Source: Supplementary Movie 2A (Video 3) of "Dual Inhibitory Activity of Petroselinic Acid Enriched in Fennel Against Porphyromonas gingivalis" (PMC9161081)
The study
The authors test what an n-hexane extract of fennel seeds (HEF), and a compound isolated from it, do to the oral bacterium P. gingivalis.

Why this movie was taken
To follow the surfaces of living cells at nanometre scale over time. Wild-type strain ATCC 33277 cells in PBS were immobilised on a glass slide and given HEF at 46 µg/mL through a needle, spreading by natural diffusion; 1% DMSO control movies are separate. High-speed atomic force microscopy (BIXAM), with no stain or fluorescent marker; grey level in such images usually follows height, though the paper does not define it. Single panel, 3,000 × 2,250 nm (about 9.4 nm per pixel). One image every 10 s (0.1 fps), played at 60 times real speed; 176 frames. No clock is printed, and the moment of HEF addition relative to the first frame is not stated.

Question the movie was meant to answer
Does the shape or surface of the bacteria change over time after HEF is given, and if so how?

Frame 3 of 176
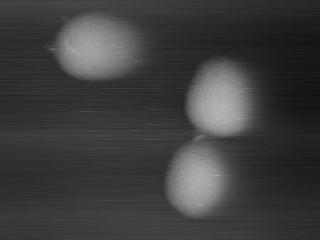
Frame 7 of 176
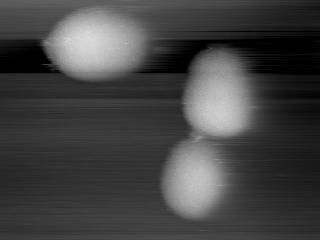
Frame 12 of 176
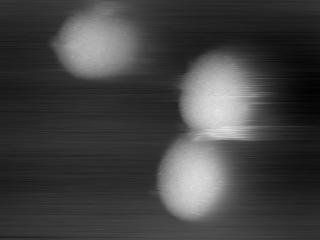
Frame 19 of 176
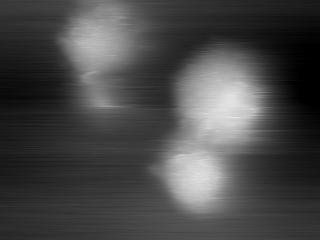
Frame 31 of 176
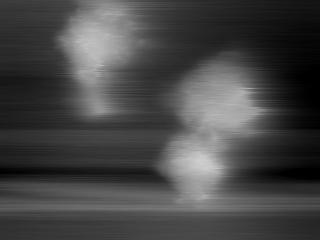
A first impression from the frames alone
Smooth cells are remodelled together in about 30 s. Seen: at frame 16 all three cells are smooth domes. By frame 19 the isolated cell has a tail, the upper paired cell is broad and uneven, the lower one has a side point, and the gap is filling. Inference: HEF reaching the field could act on all cells together, because diffusion across 3 µm is far faster than one scan. A tip picking up material would also be simultaneous. The three cells change in different ways, which a tip change alone explains poorly. Most later features date from this short window, so it decides how the movie is read.

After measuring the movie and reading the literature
Two of three drug-treated neighbours change, differently
About three minutes into a movie of gum bacteria given a fennel extract, two of three neighbouring cells enlarge in different ways; a change of the microscope tip alone explains this poorly but may contribute, and the clearest change, a tail on one cell, is already in the paper.

The tests that would decide between biology and probe (retrace and error channels, a rigid bead, a fresh tip, the logged addition time) cannot be run on this file. What follows is the best that the grey images allow.

A scanning probe followed living bacteria given a fennel extract. The first reader saw three smooth cells altered together between frames 16 and 19. The pixels change, but the description is too tidy. Two of three cells enlarge (isolated +41%, upper +27%); the lower stays at 0.30 µm² and changes only in outline. One of three grows a tail, about 310 nm long. Streaks and ledges begin at frames 10-13 and the upper cell peaks at 21, so this is a staggered change over about two minutes, steepest at 17-20.

Was it the tip? A changed tip should stamp one pattern on every cell. From 15-16 to 19, 3 of 3 cell pairs agree weakly (r 0.15-0.40). A tip inferred from one cell predicts another better than no change in 1 of 6 cases at frame 19, against 5 of 6 for a synthetic double tip. In the other HEF field, 4 of 4 measured cells extend the same way in one scan at frame 22 (r 0.78-0.93), so the direction test can find such an event.

Three results cut the other way. At frame 16 a shared tip helps in 4 of 6 cases. Small drift alone can give r up to 0.79. In the Area-4 event cross-prediction helps in only 8 of 12 cases, by small margins. So tip change alone is unlikely, but a mixed event is not excluded. Local membrane change and attached debris are not distinguishable here.

Was it the drug? Untested. 0 of 2 DMSO movies and 2 of 2 HEF movies show local protrusions. The figure's clock, labelled as time after treatment, puts the tail at 02:40 and is compatible with HEF. Synchrony is no evidence: one DMSO movie steps in 3 of 3 measured cells.

The paper already shows the tail as an HEF-induced structure (Fig 1D row a). The nearest other paper opened reports slower blebbing of this species with curry leaf (PMC8538566). What remains is a caution: in Supp Fig 4 all 3 HEF cells step up between 3.0 and 3.5 min, when Area-4 shows its common-direction step. If those are Area-4 cells, as their lysis times suggest, this first 'swelling' may be partly a probe effect. Later swelling of single cells is not touched by this.

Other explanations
Mixed event (tip contamination plus real or loosely attached material): about 30%. FOR: frame 16 shared-tip result 4 of 6; similar ledges under 2 of 3 cells at 13-16; transient upper-cell broadening; scan streaks. AGAINST: nothing decisive; needs retrace and error channels.

Tip change alone: about 10%. FOR: near-simultaneity; such an event probably occurs in Area-4. AGAINST: 1 of 6 cross-predictions and 3 of 3 weak pairs at frame 19; shapes remain different between cells at 20-24. A tip changing within a scan could differ per cell, but the tail then persists for the rest of the movie.

Display gain, levelling or drift only: under 5%. AGAINST: a 310 nm one-directional tail.

One coordinated 30 s response of all three cells: under 5%. AGAINST: onset from frame 10; 1 of 3 cells unchanged in size.

Synchrony as a sign of drug arrival: not supported. One DMSO movie steps in 3 of 3 measured cells in one scan (frame 131, +12 to 16% area).

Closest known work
Nearest: PMC9161081 (source; opened in part). Same cell and tail, reported as an HEF-induced protrusion. Left over: the staggered timing in the two paired cells, the flat size of one, and the tip tests.

PMC8538566 (opened in part). Same species and BIXAM instrument, curry leaf extract: numerous blebs by 7 min, growing to 28 min. Same: plant-extract blebbing. Differs: slower; no tail or joint change in the passages read.

PMC9587010 (opened in part): overview of AFM of antibiotic action; nothing on joint changes in the passages read.

Abstract only, not opened: PMC4834629 (explosive lysis making vesicles in a subpopulation of Pseudomonas); PMC9813222 (blind tip reconstruction for high-speed AFM).

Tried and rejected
Shared-tip fit by minimum over cells: poor even where little changed; discarded.

Cross-prediction without gain or shift correction: failed already at frame 16, so replaced by a check. The corrected version no longer fails at 16 but favours a shared tip there (4 of 6), which I count against my reading.

Double-tip reading of ledges at 13-16: offsets not cleanly measurable; left open as a partial contribution.

Fixed-threshold areas: gain-sensitive and clipped for the pair; only the isolated cell's lower limit kept.

Shape-change peaks across movies: many are field shifts or line faults (Video_2 near frame 10, Video_1 at 13-15), so not used to rank movies. DMSO step at frame 84-89: r -0.10 to 0.57, uninformative.

